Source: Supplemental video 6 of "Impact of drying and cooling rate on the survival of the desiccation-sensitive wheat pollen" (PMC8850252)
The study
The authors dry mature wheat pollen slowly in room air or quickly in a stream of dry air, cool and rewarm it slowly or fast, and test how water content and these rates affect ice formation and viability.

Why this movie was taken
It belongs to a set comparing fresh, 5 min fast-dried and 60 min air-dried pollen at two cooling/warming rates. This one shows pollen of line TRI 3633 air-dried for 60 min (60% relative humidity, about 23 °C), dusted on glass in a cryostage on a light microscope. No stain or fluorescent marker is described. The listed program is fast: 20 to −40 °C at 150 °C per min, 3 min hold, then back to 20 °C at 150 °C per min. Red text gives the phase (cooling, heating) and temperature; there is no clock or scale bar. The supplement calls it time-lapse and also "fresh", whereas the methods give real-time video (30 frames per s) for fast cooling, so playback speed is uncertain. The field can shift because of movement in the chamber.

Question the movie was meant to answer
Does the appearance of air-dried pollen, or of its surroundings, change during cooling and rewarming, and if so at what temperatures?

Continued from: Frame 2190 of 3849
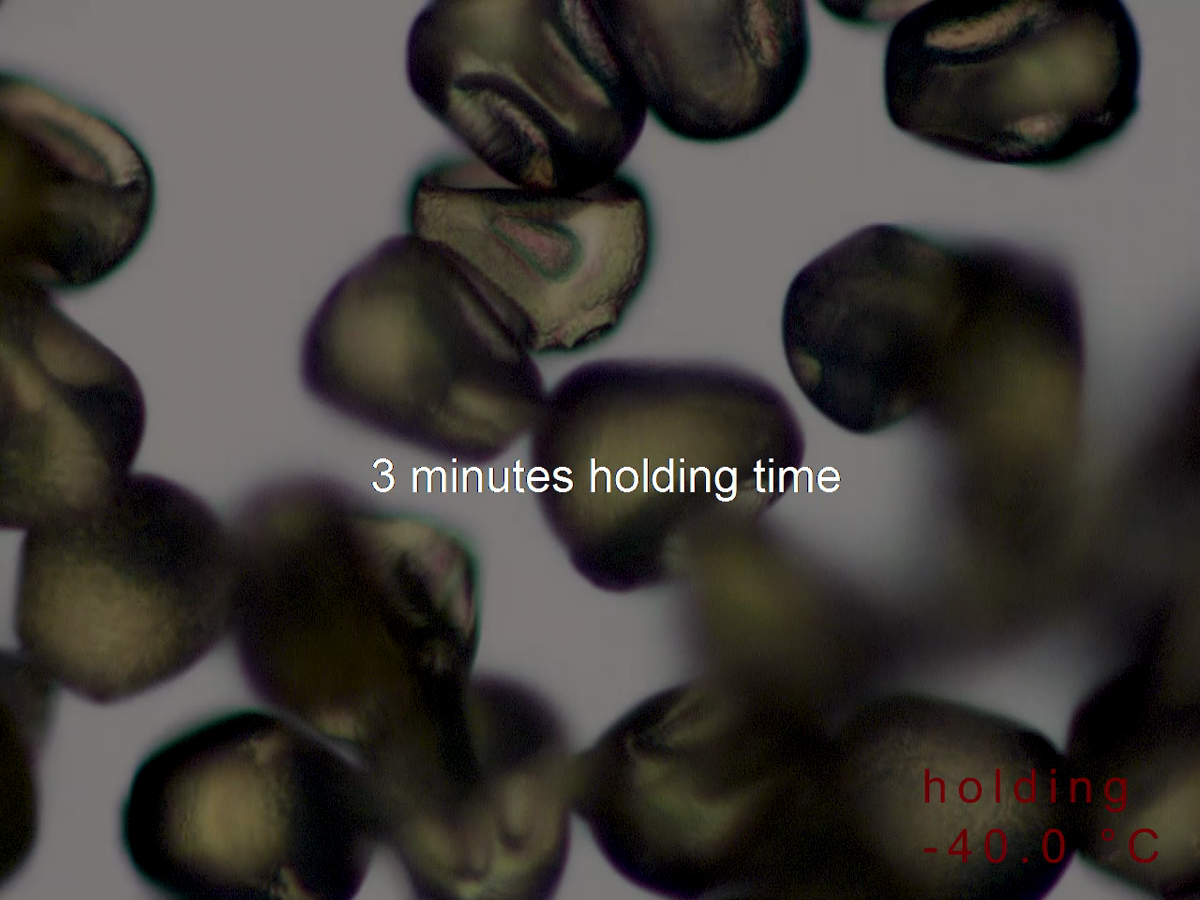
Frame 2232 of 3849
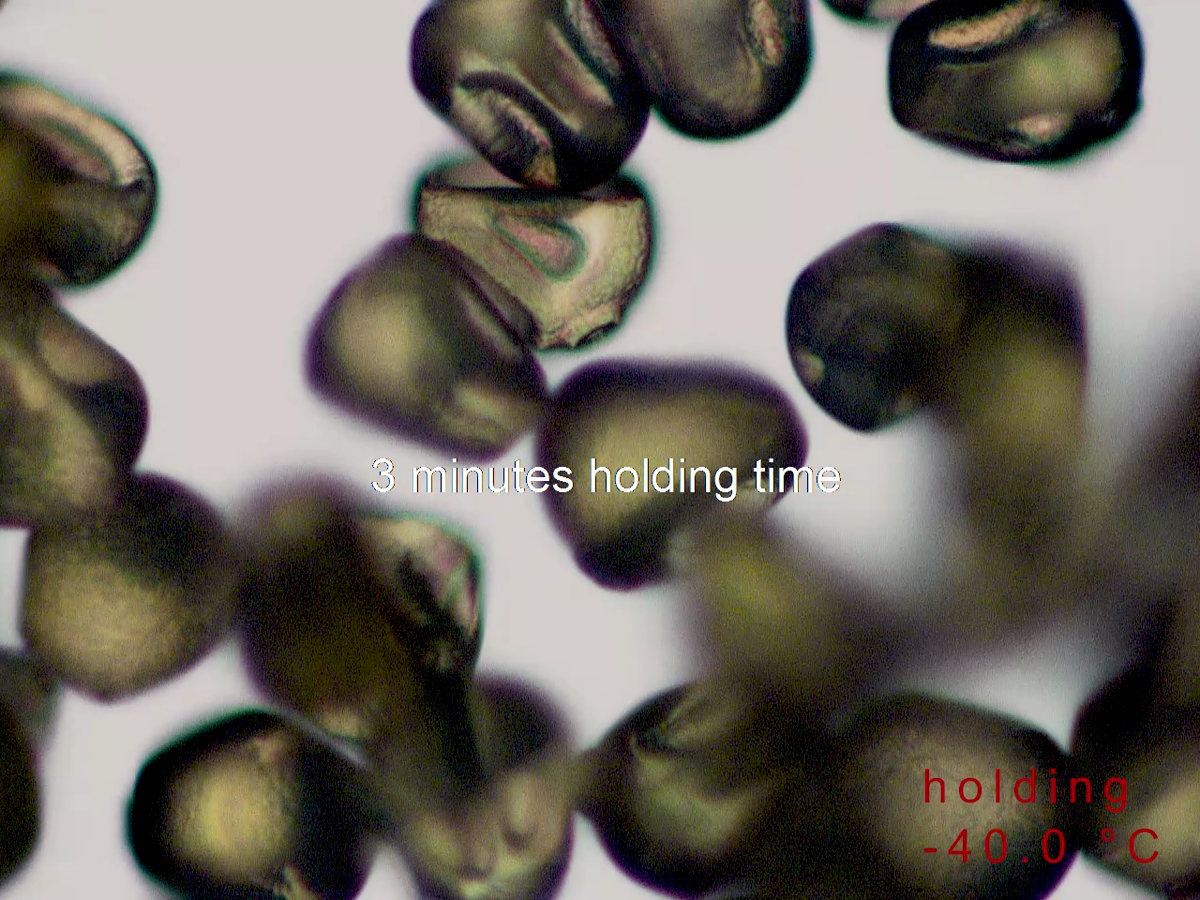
The pollen remains visibly unchanged at −40 °C. The grains brighten together with the empty space and the temperature text as the video fade lifts, so this is not crystals melting or cells clearing. The fade is not quite finished, but the two full grains below the pale half-round one already show broad translucent centres, and no resolved cell stays dark on its own. The naturally dense angular grain looks much as it did in the cold view before the caption, although the focus change still hides subtle differences.

Rewarming will start from cells that are largely ice-free, or hold only crystals too small to scatter much light. Their physical state may differ from grain to grain. In other pollens, water lowers the temperature at which cytoplasm becomes a glass (PMC11174463), so the driest cells here may be glassy while wetter ones remain very viscous liquids. Only the wetter cells would probably have enough mobile water to grow visible ice on warming.

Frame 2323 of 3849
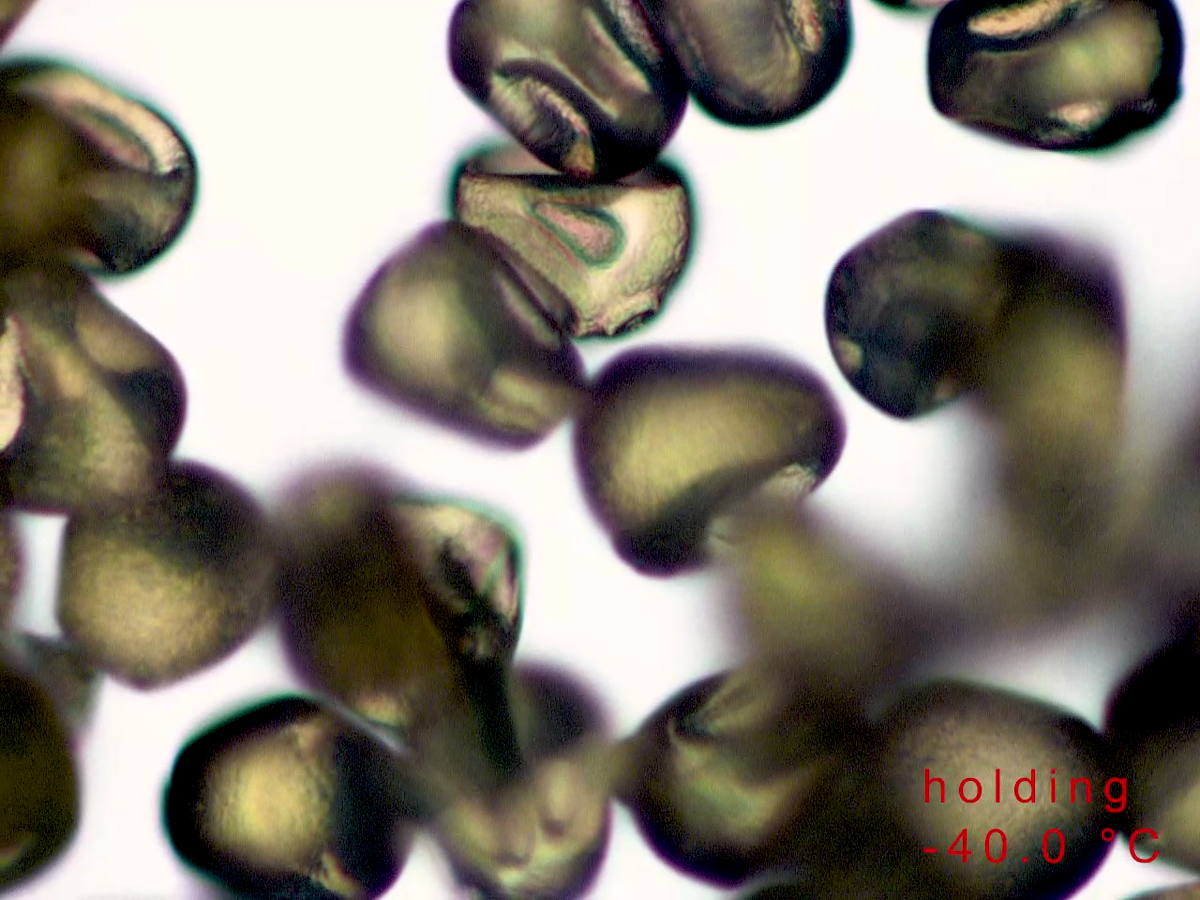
The pollen remains visibly ice-free at −40 °C. As the fade ends, brightness levels off, and over the remaining frames no resolved vegetative cell darkens on its own. The two full grains below the pale half-round one keep broad translucent centres, and the grain with the sharply creased corner keeps its folds, while the whole group drifts together. The steady stretch lasts only about one second if it runs at the rate of the cooling, so it adds little to the test of slow freezing but gives a cleaner baseline for rewarming.

Membranes in these cold, partly dried cells are probably largely in the gel phase. In other pollens, leakage often occurs when gel-phase or dry-damaged membranes meet liquid water, so harm here might appear only on rehydration. On warming, ice growing from hidden nuclei should darken single grains, then clear at least partly as it melts.

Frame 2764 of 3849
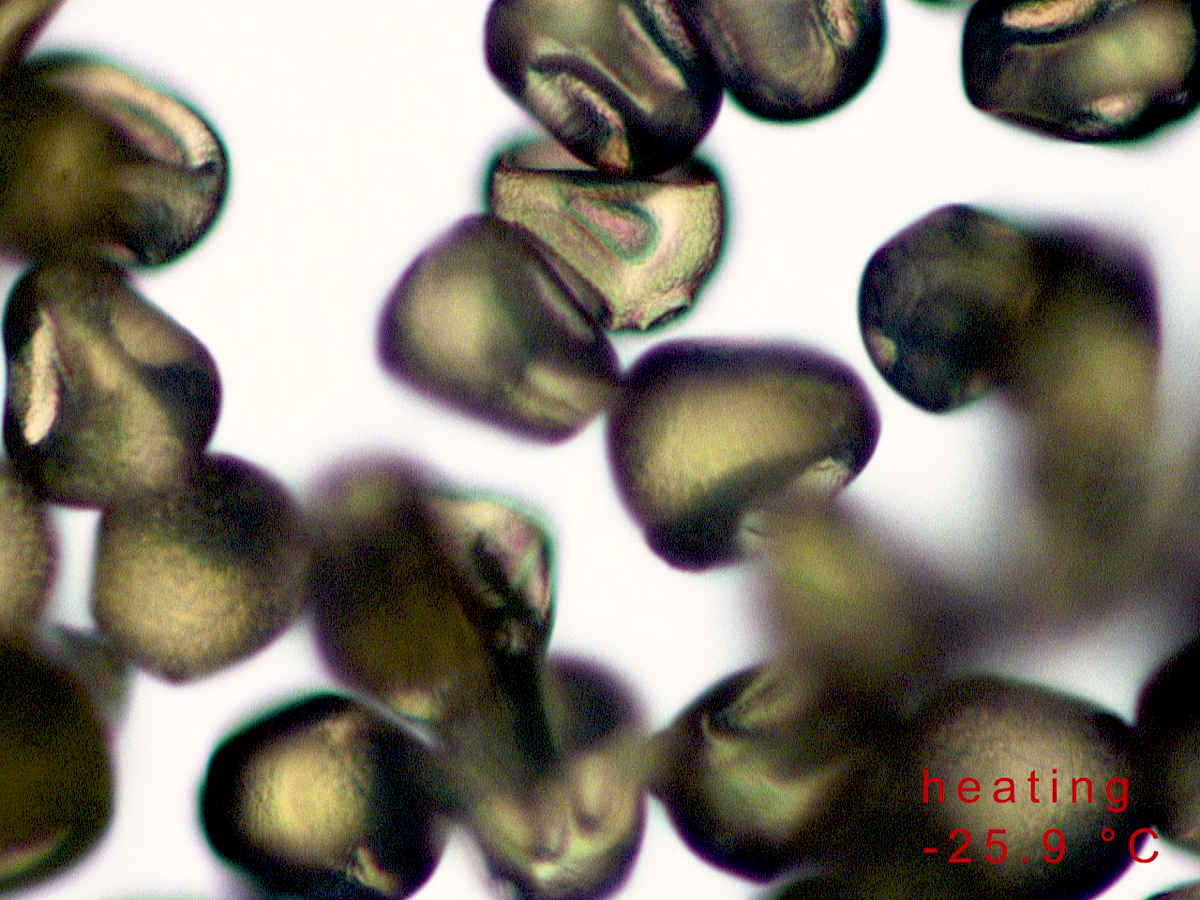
The pollen stays clear to the end of the hold and into the first moments of warming, but most of its rewarming is not shown. The group drifts on without any resolved cell darkening until the label reads about −38.3 °C. From there the picture is a still image, without even camera noise, while the temperature label keeps counting to −25.9 °C. The apparent steadiness of the grains after that point is not a response of the cells.

This removes the test that matters next. Nuclei tend to form at lower temperatures than those at which crystals grow fastest, so hidden nuclei could enlarge as viscous cytoplasm loosens. In the same paper's fast movies, frozen fresh and flash-dried grains do become darker still early in warming, and some flash-dried grains turn fully dark only then. In potato pollen of intermediate to high water content, calorimetry also finds crystallization during warming (PMC11174463). Whether any air-dried cell here did the same cannot be read from these frames.

The mottling in the rounded grain touching its creased neighbour is probably wall texture or starch, not ice, because it was already present before heating.

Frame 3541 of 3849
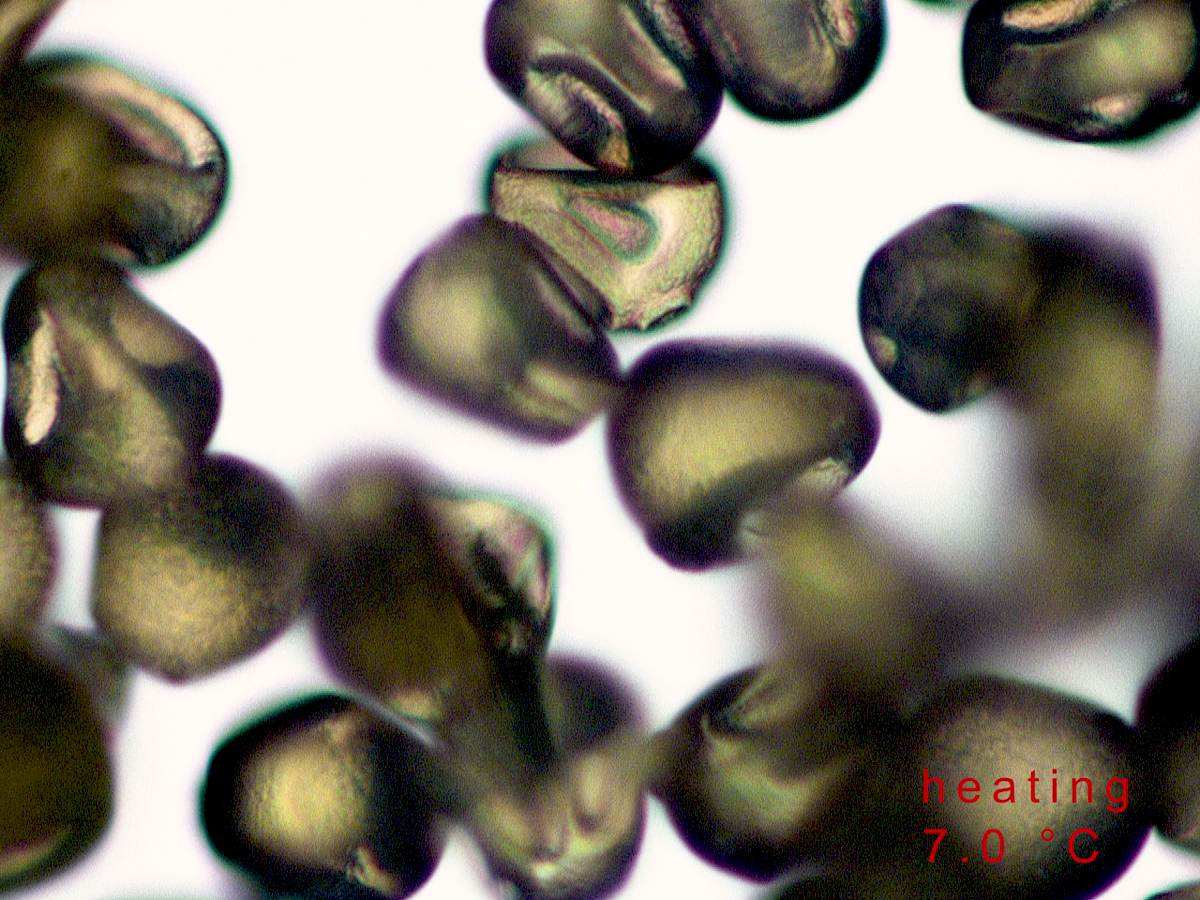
The frames do not report what the pollen does between −25.9 and 7.0 °C. The grains remain the same still image taken near −38 °C while the label climbs, so the constant bright centres, dents and clear spaces between grains show neither freezing nor its absence, and say nothing about melting, rehydration or meltwater.

This is the stretch in which ice would have betrayed itself. On the same paper's fast program, darkened fresh grains cleared between about −24 and −10 °C on the label, and flash-dried ones between about −9 °C and 0 °C, as their ice melted. The fresh grains then stood joined by liquid at their contacts.

The best evidence on rewarming air-dried pollen comes instead from the companion movie at 1 °C per minute. There, moving footage shows crumpled grains neither darkening down to −40 °C nor clearing on the way back above 0 °C, which fits too little freezable water. Fast-warmed cells probably behaved alike, but ice formed or melted during this particular rewarming cannot be excluded, and survival cannot be read.

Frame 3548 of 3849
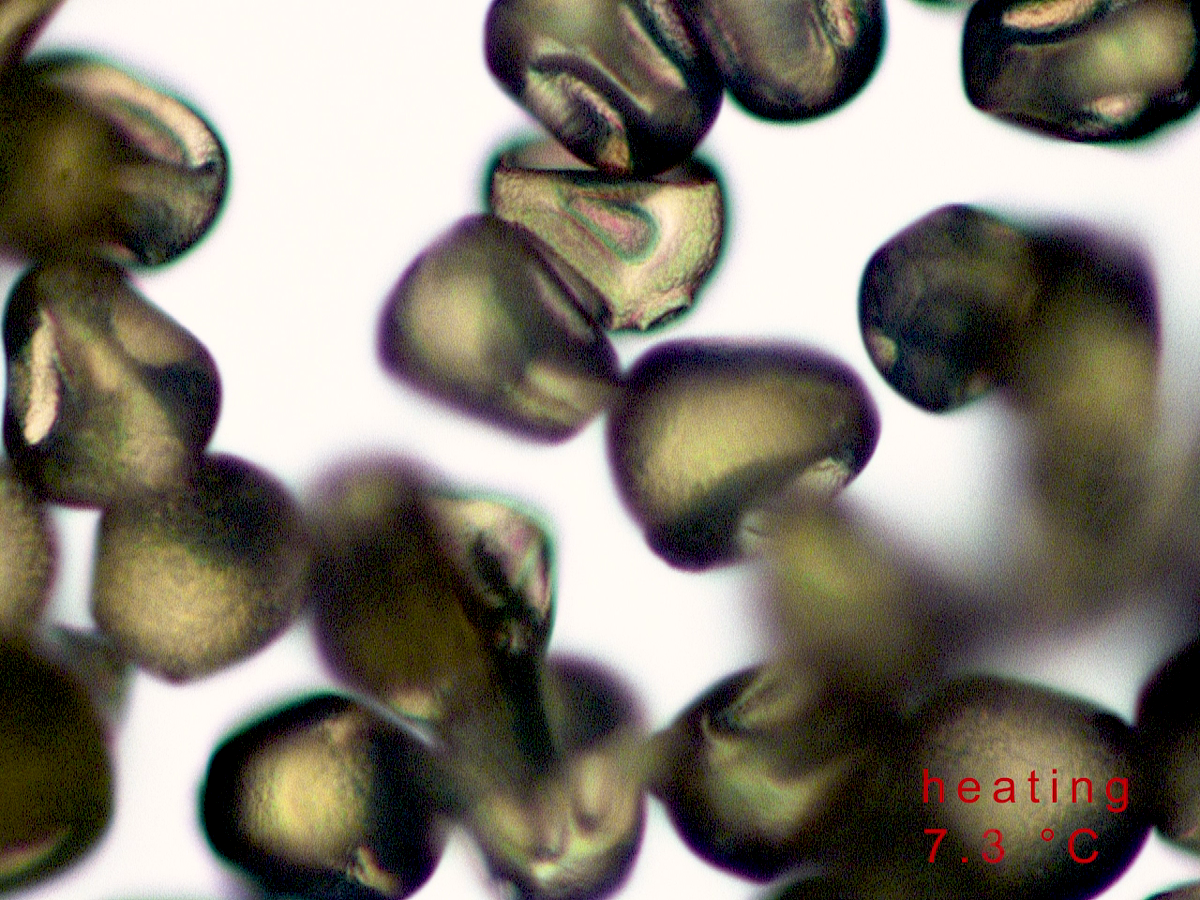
The pollen cannot be followed between 7.0 and 7.3 °C, because the same still image of cold grains continues under a changing label. The dented full grain, the creased grain and its mottled neighbour look identical because they are the same picture, not because the cells were watched and found stable.

The contacts between grains would have been the place to look. In the fresh companion movie, thawed grains end up joined by clear liquid bridges, from melted surface frost or from sap leaking out of damaged cells. Here the dry contacts belong to cells near −38 °C, when any such liquid would still be solid. Their appearance therefore cannot show whether the air-dried cells leaked or stayed whole after warming, and it cannot show whether membranes are intact.

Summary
Wheat pollen loses water quickly, and as each vegetative cell shrinks its thin wall buckles. Drying leaves less water able to freeze and a more concentrated, viscous cytoplasm. The grains were already dented and creased at 17.5 °C (frame 363), before any real cold. They passed 0 °C with only a shared camera-contrast step (about −1.0 °C, frame 827), stayed translucent at −18.4 and −34.4 °C (frames 1259 and 1658), and were unchanged when −40 °C was reached (about frame 1800) and up to frame 1947. The captioned frames that follow (1952 to about 2100) are a slowed replay of grains at 10 to 11 °C. Genuine cold footage returned after the fade, in a shifted field and focus, still without freezing (frames 2190 to 2323), and lasted until warming reached about −38.3 °C (frame 2472). From then on the movie is a still image under a running label. Temperature changed by about 0.04 °C per frame, which matches 150 °C per min only at about 60 frames per s. Drying probably left little freezable water, but supercooling or unresolved crystals remain possible.

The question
No visible change in air-dried pollen or its surroundings occurred at any temperature that was actually filmed. Clearly focused grains kept their dents and translucency during cooling (frames 363, 713, 1658), early in the hold (frames 1800 to 1947) and after the fade (frames 2190, 2323), and no frost or droplets appeared. Drift, refocusing, camera-contrast steps and the fade explain the differences seen. The cooling leg alone is weak evidence, because fresh and flash-dried grains in the companion fast movies also stayed clear while cooling and darkened only some 12 to 17 s into the hold. The stronger evidence is that the air-dried grains were still clear after the cut, when most full fresh grains and many full flash-dried ones had darkened. The movie does not answer the question for rewarming above about −38 °C, for the hidden hold, or for blurred and overlapping grains. The companion slow movie of air-dried pollen, which does show rewarming, has no visible freezing or melting. The opening title says "naturally dried" and real time, and the shrunken shapes agree, so the "fresh" label is probably an error. Viability and freezable water cannot be read here, although calorimetry cited elsewhere found no freezing in wheat pollen below about 0.28 g water per g dry weight (PMC11174463).

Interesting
1. Collapse differs sharply between grains: some are full and only dented, while one is pale, half-round and has an oval inner mark. In the flash-dried companion movies, already crumpled grains stayed clear while many round neighbours darkened, so shape may forecast which cells can freeze. Grains may have differed in starch, maturity or rate of water loss. The variation is clear; its cause is a guess. Following single grains from fresh through drying and cooling, then staining for starch and viability, would test this.

2. Walls fold irregularly, with flat facets, sharp creases and, in one grain, paired ridges with fine wrinkles. Without furrows, local wall stiffness, contents or pore position may set the folds. I am fairly sure drying made them, but unsure what places them. Repeated drying and rehydration of the same grains, with the pore located, would show whether folds recur and reverse.

3. Touching grains kept their contacts as the group drifted. Surface lipids, slight moisture or flattened faces might hold them together, though shared movement of the whole field could look the same, so confidence is low. Pulling apart fresh, dried and lipid-extracted grains at controlled humidity would test adhesion.

